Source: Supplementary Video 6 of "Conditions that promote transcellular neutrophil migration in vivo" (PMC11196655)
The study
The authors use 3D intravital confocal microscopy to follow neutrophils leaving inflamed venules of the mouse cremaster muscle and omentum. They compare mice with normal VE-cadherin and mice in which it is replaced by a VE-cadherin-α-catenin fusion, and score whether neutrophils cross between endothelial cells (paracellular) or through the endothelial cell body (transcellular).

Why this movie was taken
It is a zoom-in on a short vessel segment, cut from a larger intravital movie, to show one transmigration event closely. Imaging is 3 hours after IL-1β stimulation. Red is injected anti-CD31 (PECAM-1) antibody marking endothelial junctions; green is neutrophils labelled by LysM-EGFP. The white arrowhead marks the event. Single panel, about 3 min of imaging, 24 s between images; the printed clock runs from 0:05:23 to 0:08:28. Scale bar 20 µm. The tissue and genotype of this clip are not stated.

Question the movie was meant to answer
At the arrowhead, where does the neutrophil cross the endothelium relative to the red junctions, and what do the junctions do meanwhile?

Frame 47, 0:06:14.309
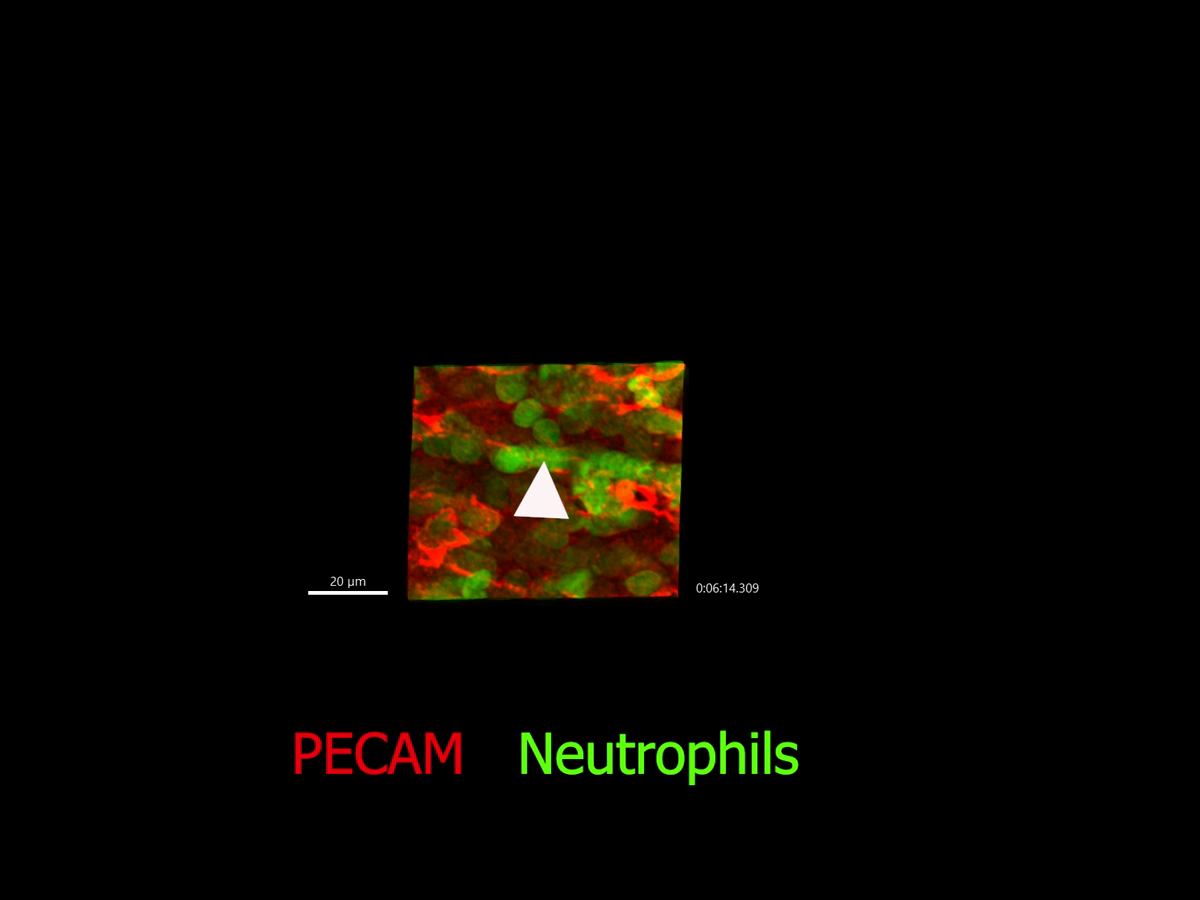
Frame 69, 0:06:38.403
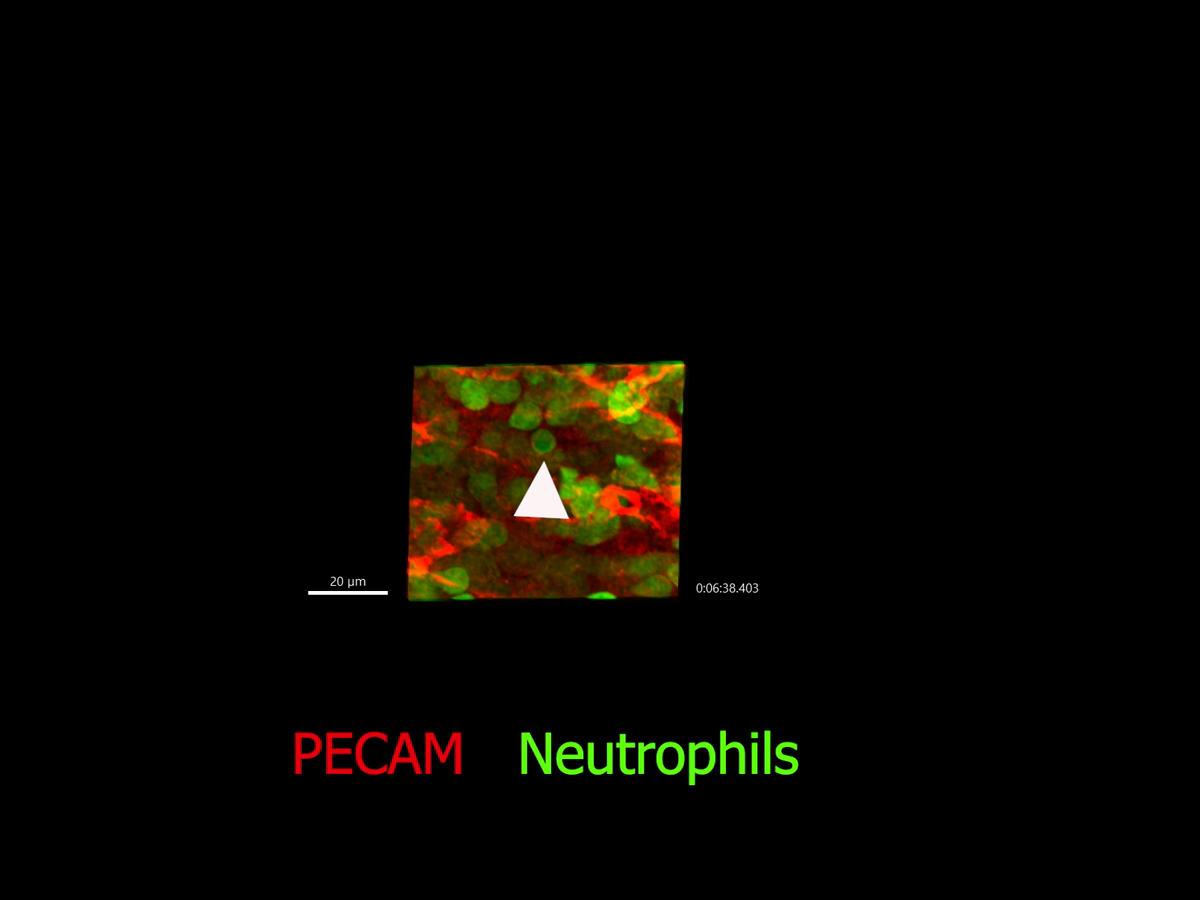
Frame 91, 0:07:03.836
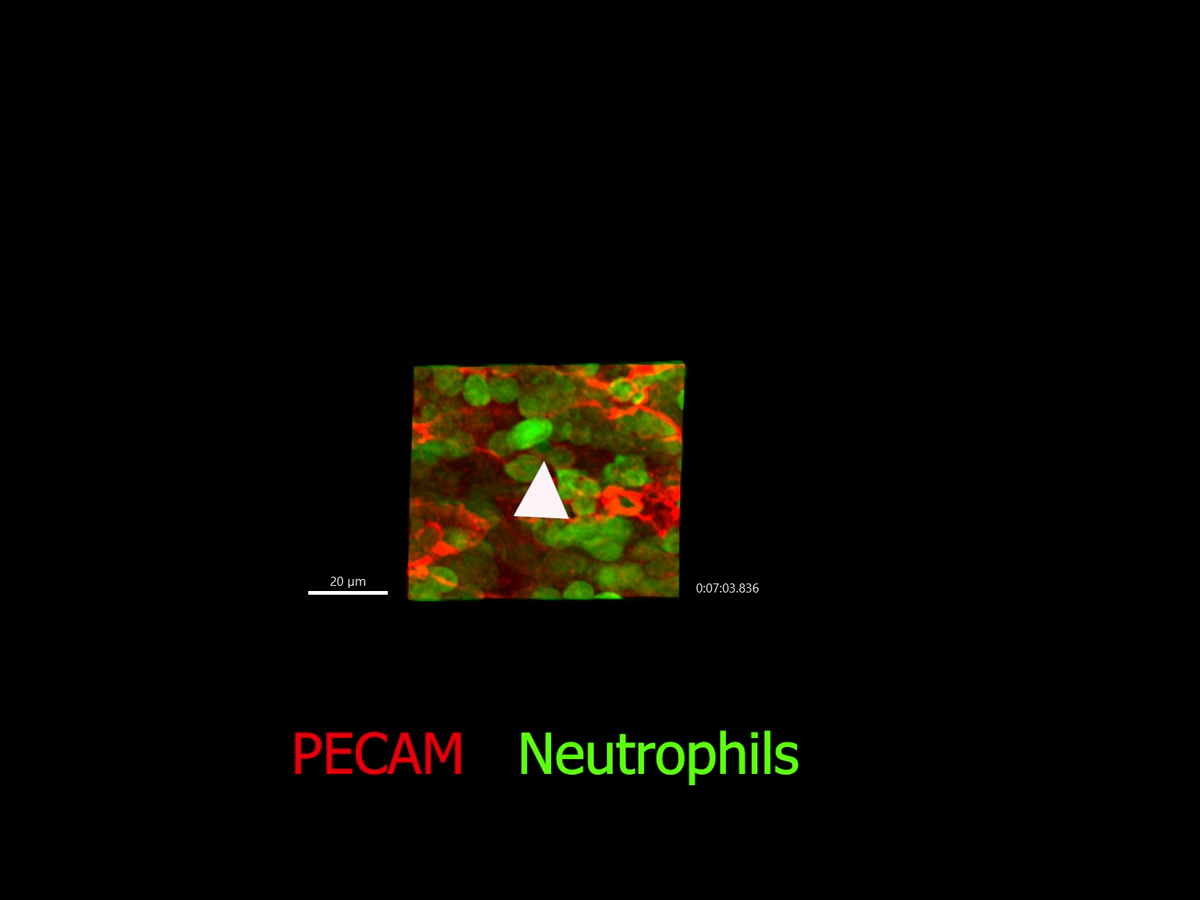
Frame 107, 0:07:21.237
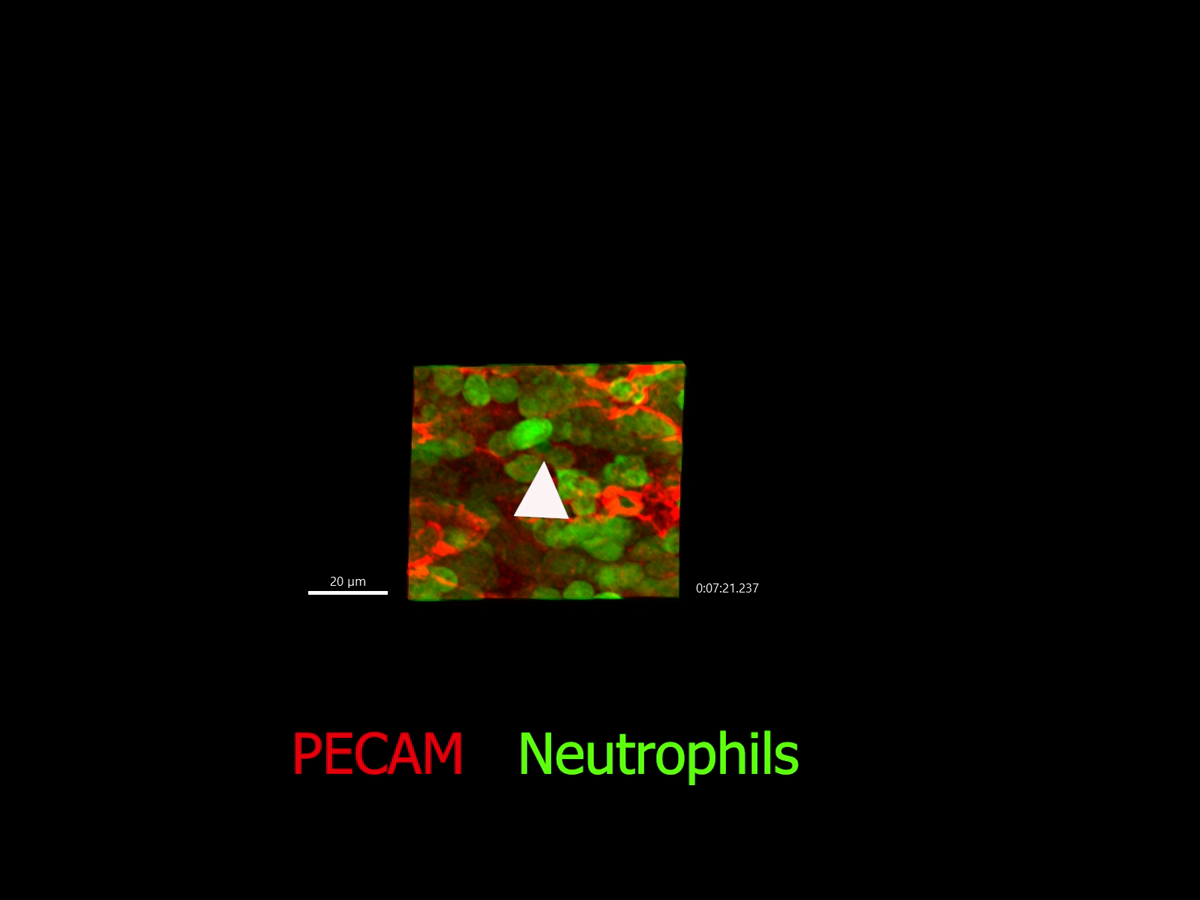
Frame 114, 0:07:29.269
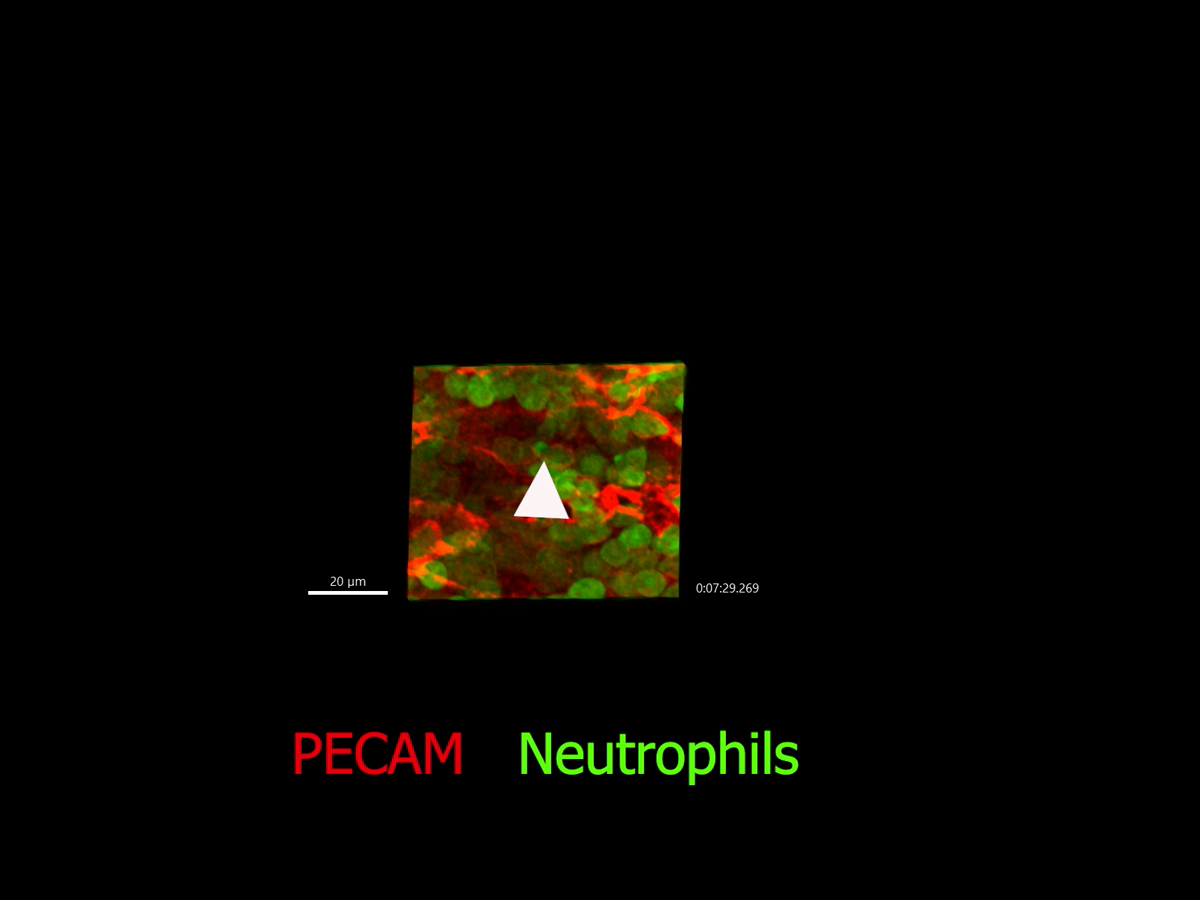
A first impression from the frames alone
A neutrophil-filled pore opens through the endothelial cell body, away from bright junctions. A hole in the PECAM-1 surface haze appears at 0:06:14 under a rounded neutrophil. It is clearest at 0:06:38 as a disc of neutrophil signal lacking PECAM-1 inside a wider cell body, persists at 0:07:03, and shrinks to a small plug at 0:07:29. By the earlier measurements it stays at one wall position about 7-8 µm from continuous bright junctions, while other neutrophils of similar brightness do not remove the haze. Transcellular crossing is a known minority route, but following one pore from opening to closing in a living venule is uncommon and directly answers the movie's question.

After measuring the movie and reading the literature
Neutrophil tunnels through an endothelial cell's body
In one filmed event, a white blood cell fills a round hole about 3 µm wide in a blood-vessel lining cell, away from the visible cell borders, and the hole is gone within about two minutes; the paper itself shows this same event as its example of crossing through a cell.

Two tests that would settle this cannot be run: there are no depth sections and no VE-cadherin label. What follows concerns one event in one movie.

A neutrophil that leaves a venule can pass between endothelial cells or bore through one. The first reader saw a neutrophil-filled hole open in an endothelial cell's face, away from its PECAM-1 borders, and close again. The observation holds and the reading is the best supported, but the paper already presents this exact event.

The clip holds eight volumes. In its red-only twin, Supplementary Video 7, PECAM-1 at one wall position falls to 22, 12, 18 and 25 units in volumes three to six; the darkest comparable patch elsewhere on the face is 36 to 43. The hole measures 1.8, 3.3, 3.1 and 1.8 µm across, so it grows and shrinks within roughly 75 to 124 seconds. It stays within about 1.4 µm of one place, with the visible junctions about 8 µm away on both sides throughout. Eight measurements of other neutrophils on this face give 47 to 81; two show mild dimming, none approaches the pore. At 07:29 the hole is still open, not merely a plug; it is gone by 07:53.

As the hole shrinks, a faint PECAM-1 outline 5.5 to 7.4 µm across appears beside it, probably the neutrophil body now beneath the endothelium. The one paracellular event shows a similar hole on a junction line, then a similar outline.

One measurement counts against the reading. In the last volume a bright PECAM-1 streak lies at the closed site, as strong as the upper junction. It is isolated from both junctions and follows the outline, so it is more likely the collapsed outline than a junction, but this is inferred. Before opening, no line is detected at the site; injected lines show that one weaker than about 40% of the upper junction's contrast would be missed. Crossing at a faint junction therefore keeps about 7%. Direction, depth and mechanism are untested.

Figure 2 shows this same pore at 06:38 and the ring at 07:53, under 'transcellular route'. The legend names the event transcellular, the text says junctions stay intact and Figure 3 counts both routes. Two-minute kinetics, round shape and PECAM-1 around pores are described in PMC4737874. What remains is one pore's diameter and lifetime: a sound illustration of a reported phenomenon, not a new finding.

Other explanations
1. Crossing at a faint junction, junction spur or small multicellular contact: about 7%. For: bright streak at the site in volume 8, arc by the pore in volume 3, no VE-cadherin label, and a line below about 40% of the weaker junction's contrast would be missed. Against: no line in volumes 1-2 above the null, and the streak is isolated and appears only after the outline.
2. Neutrophil above or below an intact sheet, with local exclusion or masking of PECAM-1: about 2%. For: no depth section; 2 of 8 control blobs show mild dimming to 47-48. Against: the red-only rendering removes occlusion by green, the pore falls to 12 against about 63, and no control blob is below 47.
3. Drift, focus, splice or rendering artefact: under 1%. Face median is 61-64 in all eight volumes.
4. Inward (reverse) crossing: direction unresolved in depth; the outline appearing after the hole favours outward movement. Low.

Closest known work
Nearest: PMC11196655 (source, opened): same event, same reading; only the pore's size and timing are added here.
PMC4737874 (opened, passages): pores in both routes, diapedesis about 2 min, largest about 1 min in, rounder transcellular pores, about 10% transcellular, PECAM-1 around the basolateral ring in both routes. Same kinetics and outline; those measurements are mostly in vitro, with fixed cremaster in vivo.
PMC2250804 (opened, passages): transcellular emigration and endothelial domes in cremaster; differs in focus on domes and permeability.
PMC4504024 (opened, passages): paracellular route most prevalent, citing Woodfin 2011, which my search did not return.
PMC8437435 (not opened; search listing): junctional protrusions as exit sites.
Left as new: nothing beyond one event's measurements.

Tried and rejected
First crops missed the panel; found at a check. Volume 2 as start of the pore: rejected, within noise. Arc in volume 3 and streak in volume 8 as a junction: not supported by connectivity or by volumes 1-2, but not excluded. Shadowing by neutrophils: rejected at pore depth on 8 control cell-volumes, with mild dimming in 2. My earlier statement that no line is left after closure was too strong and is withdrawn. Searches for a closer in vivo paper found none.

